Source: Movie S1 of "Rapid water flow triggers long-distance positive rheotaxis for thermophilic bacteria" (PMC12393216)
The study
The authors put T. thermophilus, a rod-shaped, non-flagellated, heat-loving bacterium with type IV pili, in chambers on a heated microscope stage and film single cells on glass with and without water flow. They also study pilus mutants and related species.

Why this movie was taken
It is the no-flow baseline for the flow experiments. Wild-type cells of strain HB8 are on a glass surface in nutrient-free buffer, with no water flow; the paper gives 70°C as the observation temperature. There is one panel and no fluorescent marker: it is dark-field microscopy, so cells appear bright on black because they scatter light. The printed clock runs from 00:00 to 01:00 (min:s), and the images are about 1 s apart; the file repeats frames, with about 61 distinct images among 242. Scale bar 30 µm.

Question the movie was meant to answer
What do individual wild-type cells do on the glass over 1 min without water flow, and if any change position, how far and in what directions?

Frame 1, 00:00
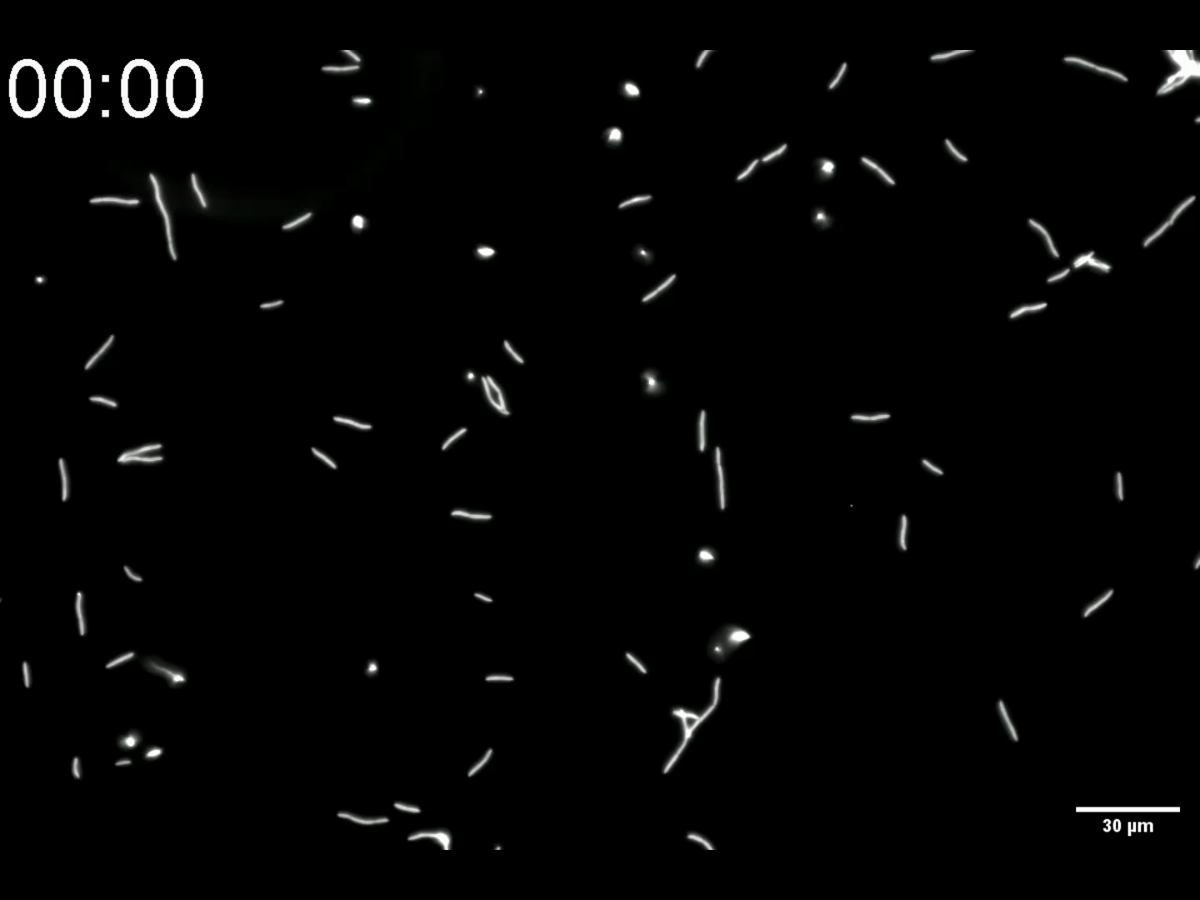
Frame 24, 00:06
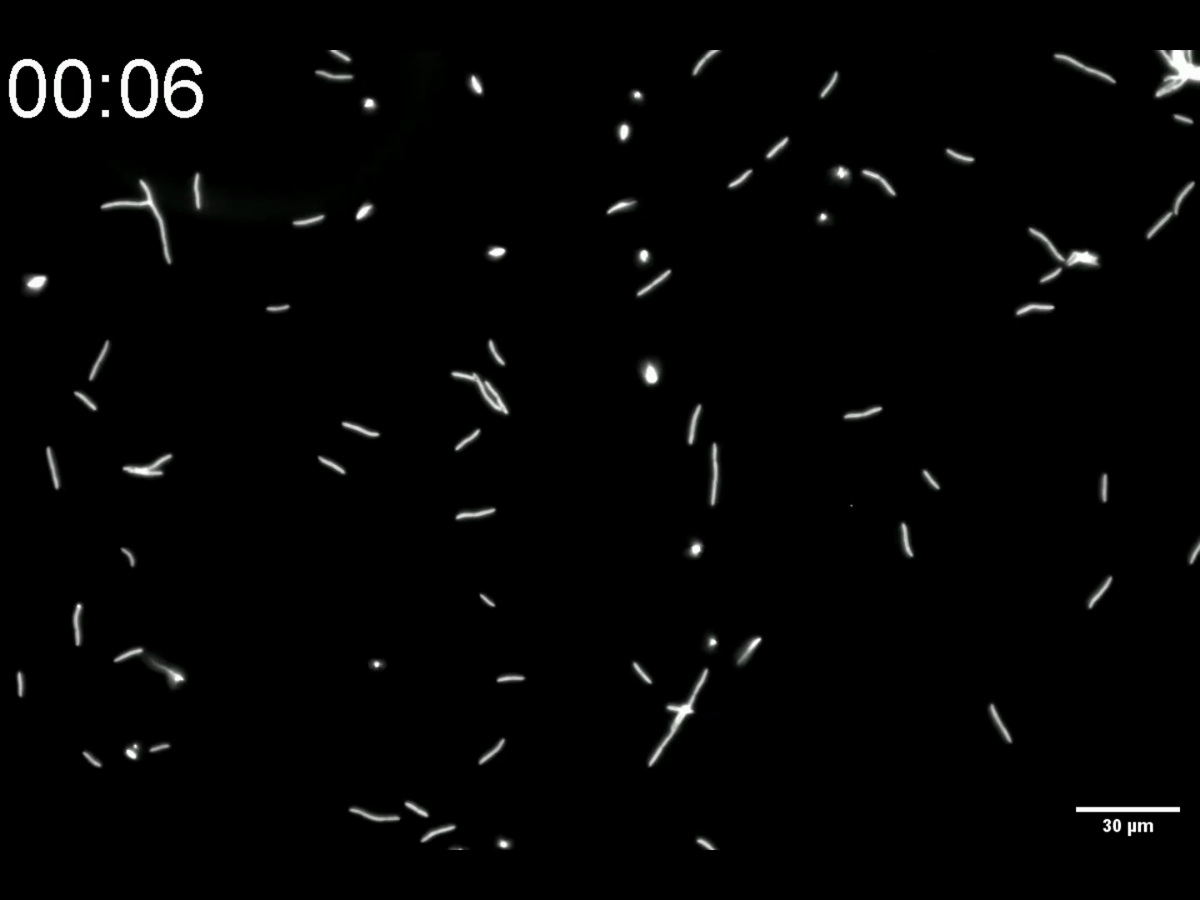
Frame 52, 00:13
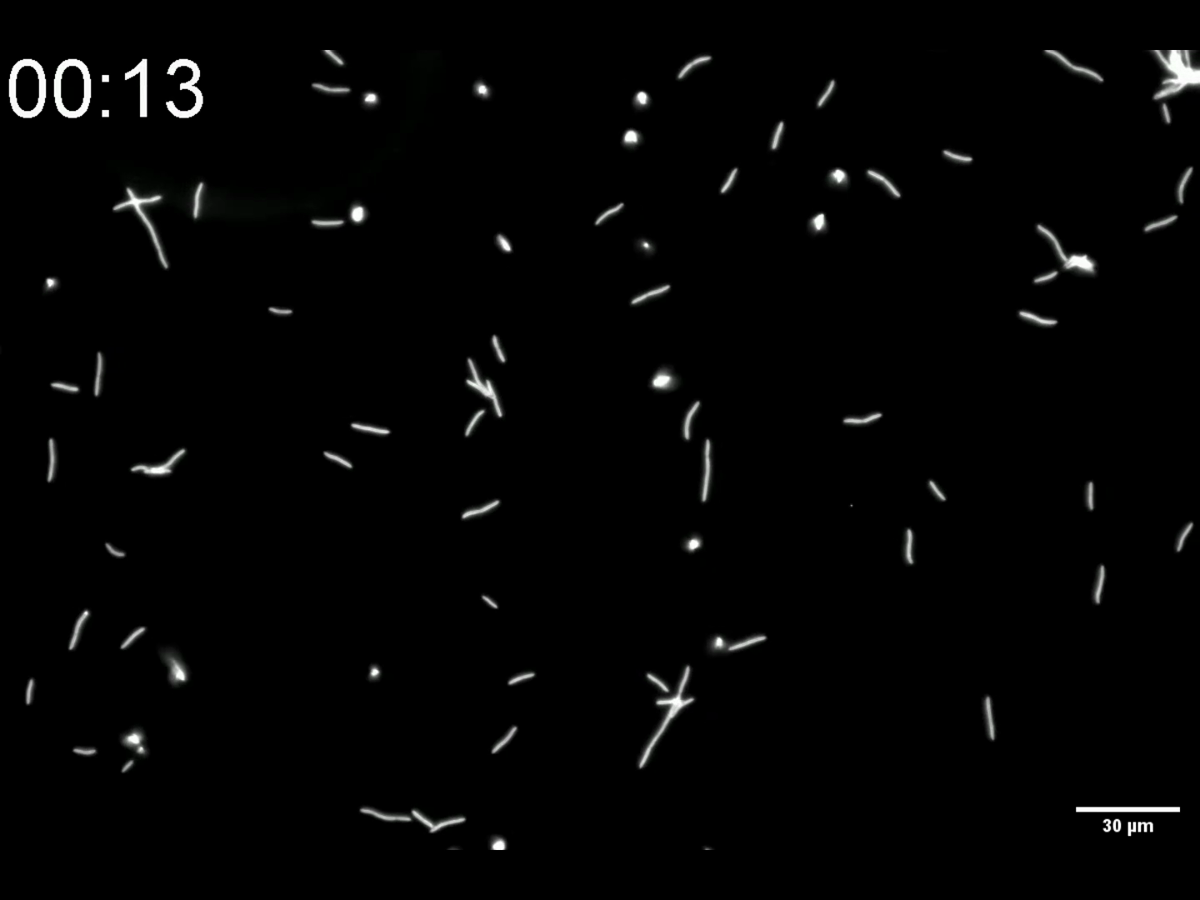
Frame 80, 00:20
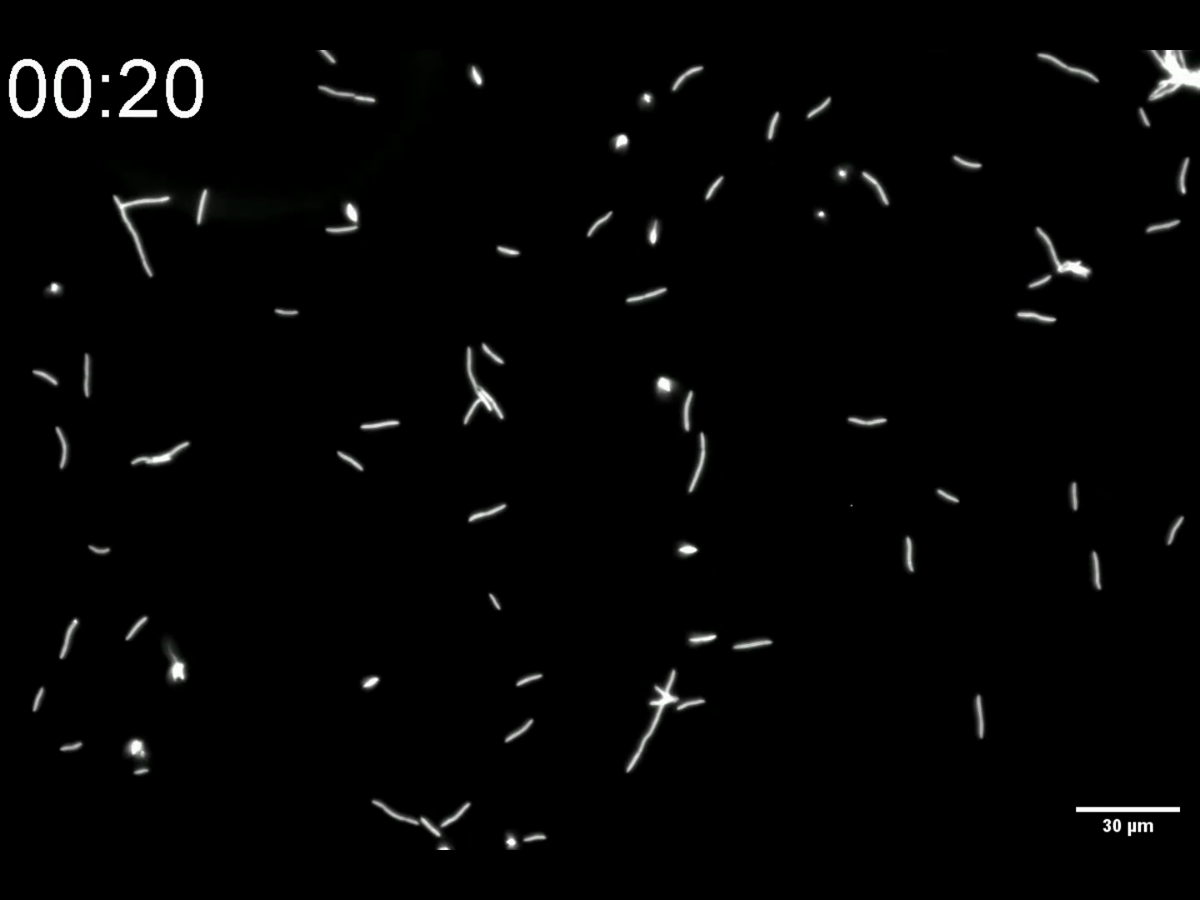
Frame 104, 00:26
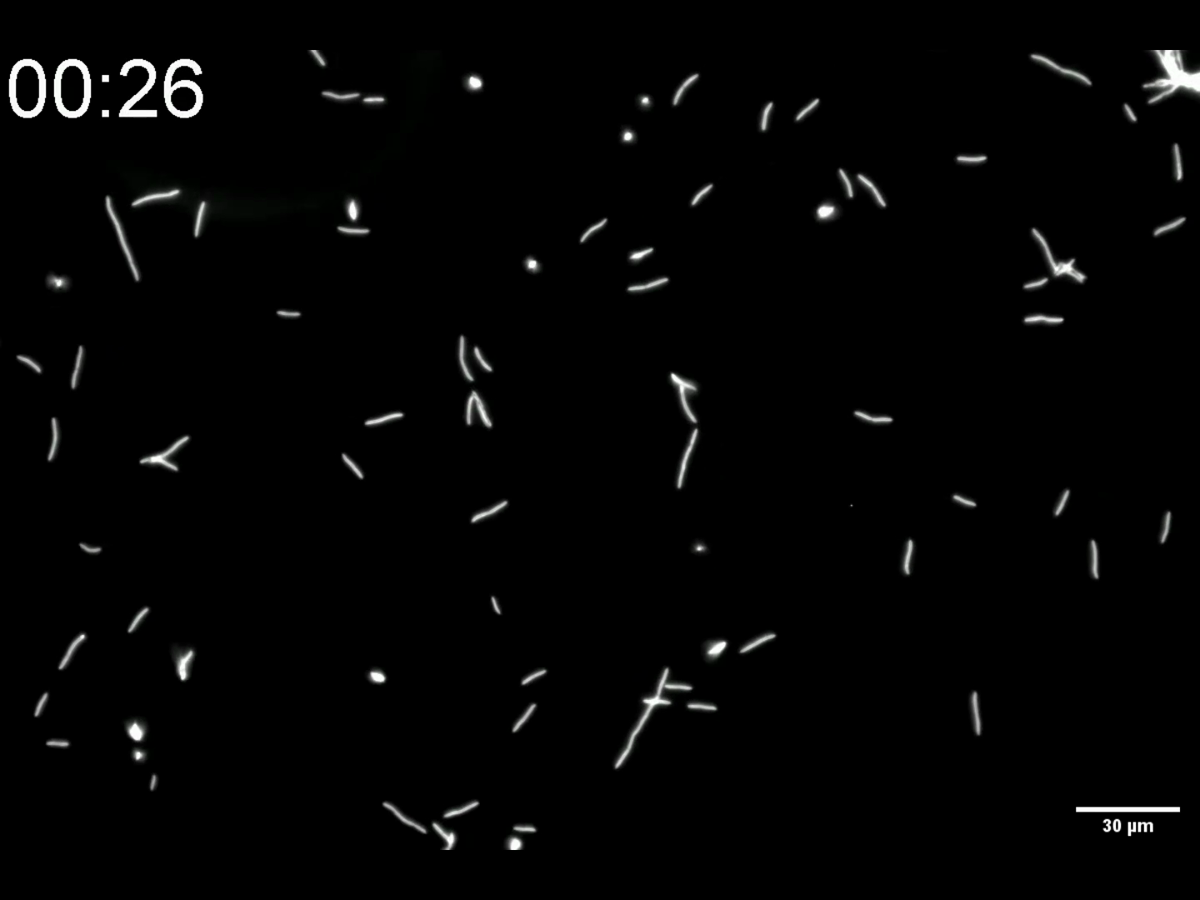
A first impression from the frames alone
Two cells converge from about 24 µm, travel together and end pole-to-pole, then overlapping. Seen: the lower rod starts about 24 µm below the upper one. The separation falls steadily, to about 15 µm at 00:20, 11 µm at 00:32, 8 µm at 00:43, 3–4 µm at 00:50 and about 1 µm at 00:57. Through most of this the two keep nearly the same position along the horizontal, both advancing rightward at about 0.4–0.5 µm/s. Their right-hand poles meet in a V at about 00:56–00:57, and by 01:00 the rods lie almost on top of each other. The notes mention only that neighbours converge. The approach is gradual and the rightward speeds match before contact, which looks less like a collision than most contacts here. Inference: long pili could link the cells before their bodies touch, or both cells could follow the same cue on the glass. Coincidence of two persistent crawlers is the null explanation.

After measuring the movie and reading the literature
Two crawling bacteria probably meet by chance
In one pair of heat-loving bacteria that start about 25 µm apart on glass and meet a minute later, one crawls straight into the other's wandering path, they slide past each other and come apart, and nothing measured here requires attraction at a distance.

Thermus thermophilus has no flagella; on glass it crawls with type IV pili. The first reader picked one pair of rods that begin about 25 µm apart and end on top of each other, and asked whether pili join them beforehand or both follow a cue. Neither cause was tested directly: pili are invisible here, and no independent no-flow field was available.

The convergence is seen. Centre separation falls from 25.5 µm to 15.5 µm at 20 s, 8.7 µm at 42 s and 3.6 µm at 55 s; poles touch at 56-57 s and the rods overlap at 60 s. 'Travelling together' is only partly right. The cells share a rightward component, but the lower is faster (about 0.7 against 0.3-0.6 µm/s) and headings first differ by about 40 degrees.

The lower rod crawls nearly straight along its own axis and does all the closing up to 40 s, while the upper rod moves away. That is not what mutual pulling predicts. Straight lines fitted to the early motion already predict a near miss of 0.4-2.3 µm at 49-57 s. The fit is imperfect: real closing lagged the prediction at 45 s, and the upper cell wandered, its heading coming near the lower's at 20-40 s. Their fine movements are not positively coupled.

The population gives no support for attraction. Pairs 10-30 µm apart neither close faster nor share headings more than tracks turned at random, in S1 or in S2, which is the same recording in a wider view. One S1 bin at 40-60 µm lies just above its closing null and does not repeat in S2. Encounters are 1 of 36 eligible pairs against 1.24 expected, and 2 of 77 in S2 against 3.0, with wide limits. The heading test does detect known coupling: two poles of one rod give a mean cosine of 0.77. Few windows lie below 10 µm, so a short-range effect remains possible.

S2 shows what follows: the rods lie side by side, one slides past, a gap opens, they touch again and part. Flow starts at 1 min, so parting may owe something to it. In the last 6 s before the end of S1 the upper rod turned toward its neighbour across about 1 µm, but it had turned as far earlier at 6-8 µm. Contact turning is known in Pseudomonas.

The paper reports random motility without flow (Fig. 1B). A chance meeting is my inference for this one pair.

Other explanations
1. Pilus tether or attraction before contact: about 7%. For: T4P length 2.8 ± 3.0 µm in vertical WT cells, 30 µm maximum in the model; the upper cell's heading comes near the lower's at 20-40 s. Against: closing is already 0.46 µm/s at about 20-25 µm, the upper cell moves away in that same window, fluctuations are not positively coupled, and the cells part later (under flow). Untested directly.
2. Common cue on the glass or drift: about 2%. For: 10-s cosine 0.73-1.0 in this pair. Against: field mean velocity is near zero, and heading correlation at 10-30 µm is null in the one field studied.
3. Short-range contact alignment in the last seconds: about 30%, compatible with the main explanation. For: the upper rod turns to about 25 degrees and lies alongside. Against: one event; it had reached 24 degrees at 22 and 26 s with a 6-8 µm gap.
4. Repeated frames or stage drift: below 1%.

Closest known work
PMC12393216 (opened): nearest; same recording, random no-flow motility, aggregation by horizontal cells. What is left is only the pair statistics in one field, which are null.
PMC11868832 (opened at collision passages): P. aeruginosa WT mostly 'touch-turn' on cell contact (120 WT events); same kind of event as the late turn, different organism.
PMC8132470 (opened at pilus passages): N. gonorrhoeae model with attractive pilus-pilus forces, correlations to 3-4 µm in microcolonies; not shown here.
PMC12024867 (opened at search words): Thermus T4P review, suggests aggregation as a possible role; no pair data in passages seen.
PMC4449605 (opened at search words): Neisseria twitching speeds; nothing on paired approach in passages seen.

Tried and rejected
Heading correlation against separation, closing rate against rotated tracks, fluctuation coupling and encounter counts gave no support for attraction at 10-30 µm in S1, or in S2 where repeated (heading, closing, encounters). One far bin (40-60 µm, S1) slightly exceeded its closing null and did not repeat in S2; six bins were tested. S5 mutants (9, 6 and 5 tracks) have median net movement of 0.1-0.2 µm/min, so approach cannot be tested. S10 is unsuitable. One S5 script failed; its replacement used a bar length read by eye.

